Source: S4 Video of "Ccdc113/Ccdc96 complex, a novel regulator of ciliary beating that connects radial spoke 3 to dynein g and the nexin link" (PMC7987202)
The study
The authors look for proteins that link the nexin-dynein regulatory complex (N-DRC) to other parts of the axoneme in the ciliate Tetrahymena thermophila. They delete genes for candidate proteins and examine cilia structure, swimming and ciliary beating.

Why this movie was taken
It shows living DRC3-coDel cells, in which the gene for the N-DRC subunit Drc3 was disrupted in the macronucleus by co-deletion. Companion videos show wild-type cells and two other mutants. Cells were in culture medium mixed 1:10 with 20% Ficoll, between slide and coverslip, and filmed through a 63x oil lens with a high-speed camera. Single grey-scale panel; no fluorescent marker is described. Recorded at 200 frames per second (5 ms per recorded frame); the file has 809 frames. No clock or scale bar is visible in the first and last frames.

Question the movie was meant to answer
How do the cilia of cells lacking Drc3 move through their power and recovery strokes, and is the movement the same from one cycle to the next?

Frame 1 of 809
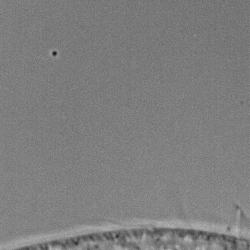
The cortex of a live Tetrahymena cell lacking Drc3 arches into view, with its cilia caught at different points of their beat. One cilium near the edge of the view stands almost straight up from the surface, as in a power stroke or the switch between strokes. Faint, low-angled lines in the pale fringe over the rest of the cortex are probably cilia lying close to the cell, as in recovery, though the halo at the cell edge hides some of them. A single frame cannot show direction of motion.

Each cilium grows from a basal body in the cortex. Dyneins walking on its nine doublet microtubules make them slide, and the nexin links of the N-DRC help turn sliding into bending. In normal ciliates, the stiff, extended cilium sweeps through the power stroke, then returns bent near the surface, so net fluid is pushed one way. Drc3 belongs to the N-DRC, and in Chlamydomonas it lies near an inner-arm dynein, so its loss could disturb where and when bends form.

The mutant clearly still builds cilia. Viscous Ficoll slows the cell, and probably the beat, so successive strokes of one cilium can be compared. The small particle in the open medium may report flow.

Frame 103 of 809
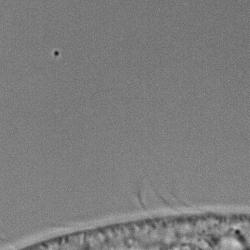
The cilia keep beating, and each patch of cortex alternates between raised cilia and almost none standing clear. Relative to the drifting cell, one stroke can be followed: a dark spot, probably the tip crossing the focal plane, rises from the surface, the shaft stands up within about 30 ms (if half the frames are repeats), then sweeps one way until it lies low some 80 ms later. That raised one-way sweep fits a power stroke, so the mutant's dyneins still drive it.

Dark-ended cilia rise again from nearly the same stretch about 150–165 ms after the first ones, which suggests a beat of roughly 6–7 per second here, although neighbouring cilia cannot be told apart with certainty.

Three neighbours now lean the same way at graded angles, which fits a phase lag between cilia, as in metachronal coordination. Earlier, two crossed when one began to rise beside another already sweeping, so a crossing need not mean poor coordination.

The cortex tilts and advances along its length, opposite to the sweeps, while the distant particle only jitters, so the cell probably moves on its own cilia. Irregularity due to Drc3 loss is not yet shown.

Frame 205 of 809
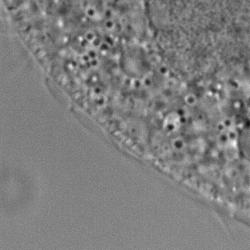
The cilia of the first cell went through another round of lowering and raising: leaning shafts sank until almost none stood clear, then a hooked cilium unfolded, stood up and swept down, and finally a group leaned the same way again. From hook to low shaft that cilium took about 100 ms, if half the frames are repeats, and it swept against the cell's drift as in the previous round. Repeated strokes in one direction show that loss of Drc3 leaves the beat polarised. The upright cilia of the last group briefly pointed at crossing angles before leaning together, so coordination looks partial, though overlap in depth could also cause this.

The view then cuts to what is probably another DRC3-coDel cell, since cortex, contents and surroundings all change at once. Here most visible cilia lie pressed along the cortex in overlapping low arcs, as in recovery, while one curves outward farther along. Loss of Drc3 therefore still permits strongly lowered postures. Inside are vacuoles, dark granules and a large, finely granular body, probably the macronucleus. Beats from the two clips cannot be compared as successive strokes of one cilium.

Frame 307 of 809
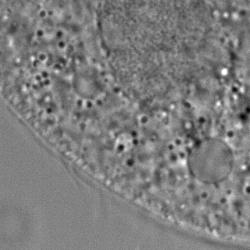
The mutant cell keeps beating and glides as it does so. Over roughly a quarter of a second, if half the frames are repeats, the macronucleus, granules and vacuoles shift together with their spacing almost unchanged, so the whole cell is moving rather than its cytoplasm streaming. A blurred particle in the medium drifts along a different path. Measured against that particle, the cell slides mainly along its own cortex.

Cilia first lying low rise with dark tips, stand out as several curved shafts and sweep down, leaving a nearly bare cortex; another round follows on much the same stretch about 120 ms later. These raised shafts sweep mainly one way, opposite to the slide past the particle, which is what power strokes propelling the cell should do, although one particle cannot exclude local flow. Now one cilium arcs close to the surface while fainter shafts stand out nearby, so neighbours occupy different phases. That fits either a metachronal lag or loose coordination; irregularity between cycles remains unproven.

A large, smooth vacuole enters view with the cell and keeps its size, so no contraction is seen. It could be a contractile or a food vacuole.

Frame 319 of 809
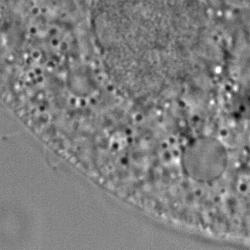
Neighbouring cilia of the Drc3-lacking cell leave their low, recovery-like posture and begin to rise from the cortex. Over roughly 30 ms, if half the frames are repeats, the upper one changes from a dark spot at the surface to a short shaft reaching outward beneath that spot, probably its tip bending through the focal plane. Lower down, a shallow arc becomes what looks like a tight hook. A short leg stands beneath its dark end, so this may be two cilia, one arching low and a second rising into it, rather than one sharply bent axoneme. The faint standing shafts seen earlier fade as this happens.

This could be the turn from recovery toward a power stroke, in which dynein-driven sliding reshapes the bend, but movement in depth could also change the outline. The neighbours differ in shape at the same moment, so they are probably at different phases. One partial stroke cannot show whether cycles differ.

The macronucleus, granules and unchanged large vacuole shift together while the blurred particle barely moves, supporting whole-cell gliding.

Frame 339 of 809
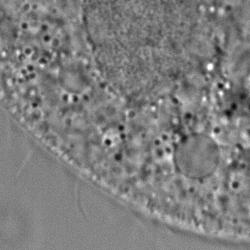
Neighbouring mutant cilia now move in opposite directions along the cortex. The apparent hook separates into two shafts: one shoots upright and, within about 30 ms (if half the frames are repeats), leans over against the cell's glide and fades, in the direction of the earlier power strokes. The other, curved and dark toward its tip, slowly straightens and swings the opposite way, with the glide, until it stands nearly straight. A neighbour farther along first appears as an inclined shaft and also rotates slowly more upright in that direction, its outer part still curved back.

Loss of Drc3 therefore does not stop axonemes from unbending and extending. The slow swing of the last two runs with the glide, whereas a propulsive stroke should push fluid the other way, so they are probably in late recovery, poised for a power stroke. In known Tetrahymena beating the return is slower and bent near the surface [PMC12517402]. Here two returning shafts stand well clear of it. That could be a poorly lowered recovery without Drc3, or a sideways swing seen at an unusual angle. Neighbours in recovery and power stroke at once fit a phase lag, but one group cannot show that the lag is regular.

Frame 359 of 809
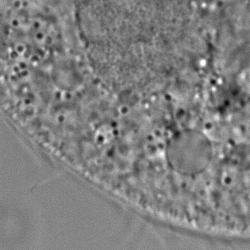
The lower extended cilium of the mutant carries its slow swing past upright until it leans the other way, still in the direction of the cell's glide. Over about 50 ms, if half the frames are repeats, it turns from a curved shaft leaning one way to a shaft leaning the other. It keeps a kinked, dark outer part and looks shorter than the upright cilium seen earlier, so its outer end probably bends out of the focal plane. The upper cilium does not go down ahead of it: it stops near upright and fades with its shaft tilting back in the opposite direction, as in the earlier power strokes.

The raised shafts seen sweeping quickly in this cell went against the glide, so the lower cilium's slower swing is best read as recovery, continuing the interpretation of the last note. What is unusual is its posture, since in known ciliate beating the return runs bent and close to the surface. Weak or mistimed bending without Drc3 could leave it raised, but viewing angle or a cilium seen partly end-on could give the same outline.

Farther along, faint shafts emerge at another phase, so neighbours remain out of step.

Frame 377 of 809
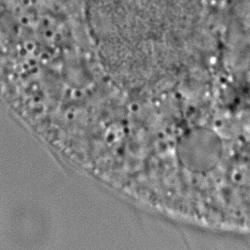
The lower cilium reverses and appears to make its power stroke. Instead of folding down in the direction it was leaning, it lengthens, swings back through upright and tilts the other way within about 25–30 ms (if half the frames are repeats), then fades. The preceding swing in the opposite direction took roughly 85 ms from its first inclined posture. A slow return followed by a fast, extended sweep is the asymmetry expected of a ciliary beat [PMC12517402], so the mutant axoneme still switches bending direction and still extends fully. The fast sweep also runs against the cell's glide, as propulsion requires.

Low, long shafts separate slightly from the cortex beside it, a posture that fits recovery in its neighbours. Farther along, another cilium emerges as a smooth curve, its outer part moving farther than the cell body, so its own bending must contribute. Low and raised neighbours again coexist, as expected from a phase lag, but this is one cycle only and says nothing yet about repetition.

The cell contents stay almost in place, then jump late together, and the blurred particle shifts in a similar direction, so that late jump is shared flow or movement of the image.

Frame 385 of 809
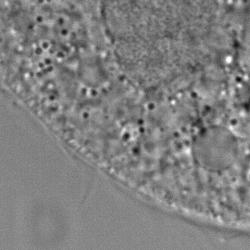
The mutant cilia swap roles along the cortex within about 20 ms, if half the frames are repeats. The cilium that had just curved outward leans over toward the surface and is lost as a standing shaft, leaving only a faint spot near its path, perhaps its tip passing through the focal plane. Meanwhile another cilium, on the stretch between it and the low shafts, appears first as a trace and then stands steeply out from the cortex, gently curved, and starts to tilt in the direction of the power strokes. The low shafts settle back against the cell.

Raised and lowered neighbours thus again alternate, as a phase lag would produce, and axonemes lacking Drc3 still extend after low postures. The new shaft stands where the last cilium swept only some 30–40 ms before. That is short against the 110–165 ms between strokes suggested earlier, so it is probably a neighbour at another depth rather than a second stroke.

Granules, macronucleus and large vacuole shift together, and the blurred particle moves slightly farther in the same direction. The whole image or fluid is therefore shifting, while the cell still slips a little backward relative to the particle, as in its earlier glide.

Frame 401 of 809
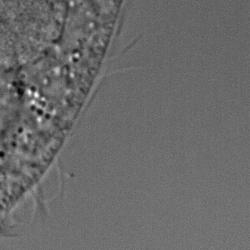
Before the view changes, the mutant cilia pass the beat along the cortex. Over about 25 ms, if half the frames are repeats, the steeply standing cilium keeps rotating in one direction, its tip moving roughly twice as far as the cell drifts, until it fades from view. Behind it, a low shaft peels off the surface, and another farther along then stands out. Both end in dark spots, probably tips bending through the focal plane. This order strengthens the case for a phase lag between neighbours without Drc3, but still shows no repeat stroke of one cilium.

The movie then cuts to what is probably another DRC3-coDel cell. Two groups of raised cilia, some straight and some curved, flank a stretch where shafts lie low or none stand clear. That spacing could reflect a metachronal wave. The lower group crosses at several angles, from looser coordination or merely overlap in depth; one view cannot tell which.

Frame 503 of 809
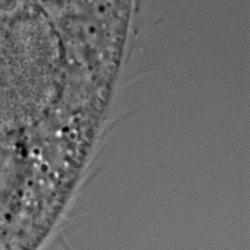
The mutant cell's cilia end this interval in what looks like an ordered array. At least four along the cortex lean the same way at fairly even spacing, their tips trailing opposite to the cell's drift. Over about a quarter of a second, if half the frames are repeats, raised groups gave way to low shafts, then to kinked and curved cilia, a nearly bare cortex, a crossing, hooked pair, and finally this row. Throughout, raised shafts rise with dark tips and mostly sweep one way, against the drift, as propulsive power strokes should. Standing cilia return to the same stretches at roughly 110–145 ms, so about two rounds fit here. Crossings occur when one cilium starts to rise beside another already leaning, so they may reflect a normal phase difference, overlap in depth or looser timing without Drc3.

Macronucleus and granules shift together, so the cell moves as a whole, pausing briefly before going on. No clear particle in the medium rules out flow or stage drift. Several granules also fade or reverse contrast, suggesting that the cell rolls slightly or changes depth. That could bring different cilia into focus, so differences between rounds are not yet evidence of irregular beating.

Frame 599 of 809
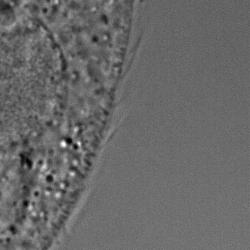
The mutant cilia keep beating while the cell's drift dies away. Macronucleus and granules slide together for roughly the first half of this quarter-second (if half the frames are repeats), then almost stop, yet cilia still rise and sweep in the same direction as before. Drift therefore does not simply follow the visible beat: forces from cilia elsewhere may balance, the coverslip may hold the cell, or earlier flow may have faded.

The evenly leaning row does not last. A hooked pair and then two nearly parallel curved cilia rise from the cortex beside the granules. Later, one cilium stands straight out while a neighbour points the opposite way to the earlier row, a posture from which other cilia here begin their power stroke. Two neighbours then arch until their tips nearly meet; both then lean in the usual stroke direction, and only low shafts remain. The convergence is thus brief and resolves into an ordinary sweep, so it may be a phase difference between neighbours or overlap in depth rather than failed coordination. Standing cilia recur on this stretch within about 145 ms, but which are the same cilium cannot be settled. Some granules fade midway, again suggesting slight rolling or focus change.

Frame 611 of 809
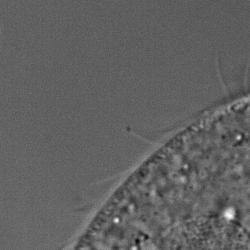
The movie cuts to what is probably another DRC3-coDel cell, so nothing here continues a stroke from the last clip. In this cell, the cilia form a rough gradient of posture. Two stand nearly upright, the next clear shaft leans slightly and ends in a dark spot, probably its tip bending through the focal plane, and those farther along lean the same way, closer to the cortex. Such grading is what a phase lag between neighbours would produce, as in a metachronal wave. One faint low shaft between the upright and slightly leaning cilia breaks the order, either from looser timing without Drc3 or because it belongs to a row at another depth.

A single view cannot tell whether the leaning cilia are ending a power stroke or in recovery. The short striations just under the cortex are probably docked mucocysts or mitochondria, and the finely granular body deeper inside is probably the macronucleus. These landmarks could separate cell drift from ciliary bending.

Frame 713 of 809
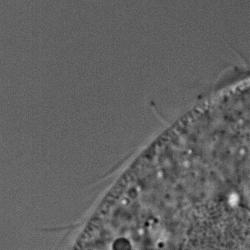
One mutant cilium now repeats its stroke. The dark-ended shaft present at the start of the clip sweeps down, and from the same place relative to the cell's contents a dark tip rises again about halfway through, becomes an upright, then leaning shaft, and lies low; near the end it rises a third time. The matching postures come at intervals of about 125 and 135 ms (if half the frames are repeats), so its beat runs at some 7–8 per second. The shape is similar each time, except that the middle stroke carries a kinked or overlapping piece beside the tip. Axonemes without Drc3 can therefore cycle fairly steadily, unless close neighbours are standing in for one another.

Farther up, another cilium shows a whole turn: a dark spot, probably its tip, creeps along the surface opposite to the stroke, then a shaft lifts, stands and sweeps down. Its rise crosses a neighbour already sweeping, which explains the crossed pair as two phases of the beat. The graded row that follows sinks in turn, so phase lags still arise without Drc3.

Macronucleus and granules advance slowly together, and a dark, round vacuole enters with them. The raised shafts sweep opposite to this advance, compatible with propulsion.

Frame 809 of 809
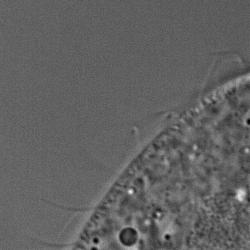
The same mutant cilium beats once more, and a neighbour shows where repetition can fail. The dark-ended shaft standing at the start sweeps down, and its tip rises again from the same place about 150 ms after its previous rise, if half the frames are repeats. The shaft then passes through nearly the same upright and leaning shapes as before. No other rise is seen from that place in between, so this is probably one full cycle, slightly longer than the one before it. Loss of Drc3 thus leaves the stroke of this cilium largely reproducible.

The next cilium up the cortex is less consistent. Early in the interval its tip, seen as a dark spot, skims the surface against the stroke direction; the shaft then lifts, stands and sweeps down, as it had about 165 ms earlier. In the next round the spot skims the surface again on time, but the shaft that follows stays low and long at the end of the movie, crossing a neighbour, when it should already have swept down. Delayed or faulty switching from recovery to power stroke without Drc3 could do this, but so could the slight rolling suggested by fading granules.

The macronucleus and unchanged dark vacuole advance slowly together, so drift hardly explains these changes. A defect specific to Drc3 needs the wild-type comparison.

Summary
Tetrahymena swims by turning dynein-driven sliding of doublet microtubules into ciliary bending, and the N-DRC helps restrain that sliding. Cells lacking Drc3 still build cilia that bend, extend and return toward the cortex. If half the frames are repeats, the movie covers about 2 s in four clips, probably of different cells. Once cell movement is allowed for, raised shafts mostly sweep one way, opposite to the cell's drift along its cortex, as power strokes should. In the first clip (to about 0.5 s), a stroke takes about 80 ms from upright to low. In the second (to about 1.0 s), two cilia swing slowly the other way while standing well off the surface, and one of them then reverses and sweeps back within about 30 ms. In the third (to about 1.5 s), crossing cilia give way to a leaning row (about 1.26 s), and drift fades. In the last clip, one cilium probably repeats its stroke through three intervals. Organelles mostly shift together, so whole cells move or roll slightly.

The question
The movie answers the first part. Tips rise as dark spots, shafts extend and sweep one way, and low shafts or spots skimming the surface fit recovery. In the second clip (frames 325–371) the slow return of one cilium, about 85 ms, is raised rather than pressed to the surface, and its extended stroke is faster.

Sameness is partly answered. In the last clip one cilium takes similar postures at intervals of about 125, 135 and 150 ms (near frames 611, 660, 714 and 775), with broadly similar shapes. A neighbour repeats once after about 165 ms, but its third round stays low at frame 809. Beating is thus rhythmic, at about 6–9 per second, with some variation in timing and shape. Rolling, or a neighbour taken for the same cilium, remains possible. In the companion wild-type video the cortex repeats its pattern every 22–24 recorded frames, consistently over the stretch examined; in the mutant, recurrence varies more between patches and clips (about 22–34). Mutant cells drift more and the wild-type recording rate was not checked, so this supports less regular beating without proving it.

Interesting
1. Two returning cilia stand well clear of the surface (frames 325–361). The motion is clear; calling it a recovery defect is a guess, since a sideways swing seen at another angle could look alike. Confidence is moderate to low. Tracking tips in three dimensions in wild-type, mutant and rescued cells would test it.

2. Some crossings and apparent hooks come from neighbours at different phases. The hook at frame 319 separates into two shafts, and the crossing pairs near frames 661 and 727 show one cilium rising beside another already sweeping. Whether the phase lag is looser without Drc3 needs row-by-row phase measurement against wild type.

3. Cell drift nearly stops while visible cilia keep sweeping (before frame 599). That uncoupling is fairly clear, but its cause is not: cilia elsewhere, coverslip contact or fading flow could explain it. Tracer beads with simultaneous cell tracking, plus immobilised cilia as a control, would separate propulsion from passive flow.

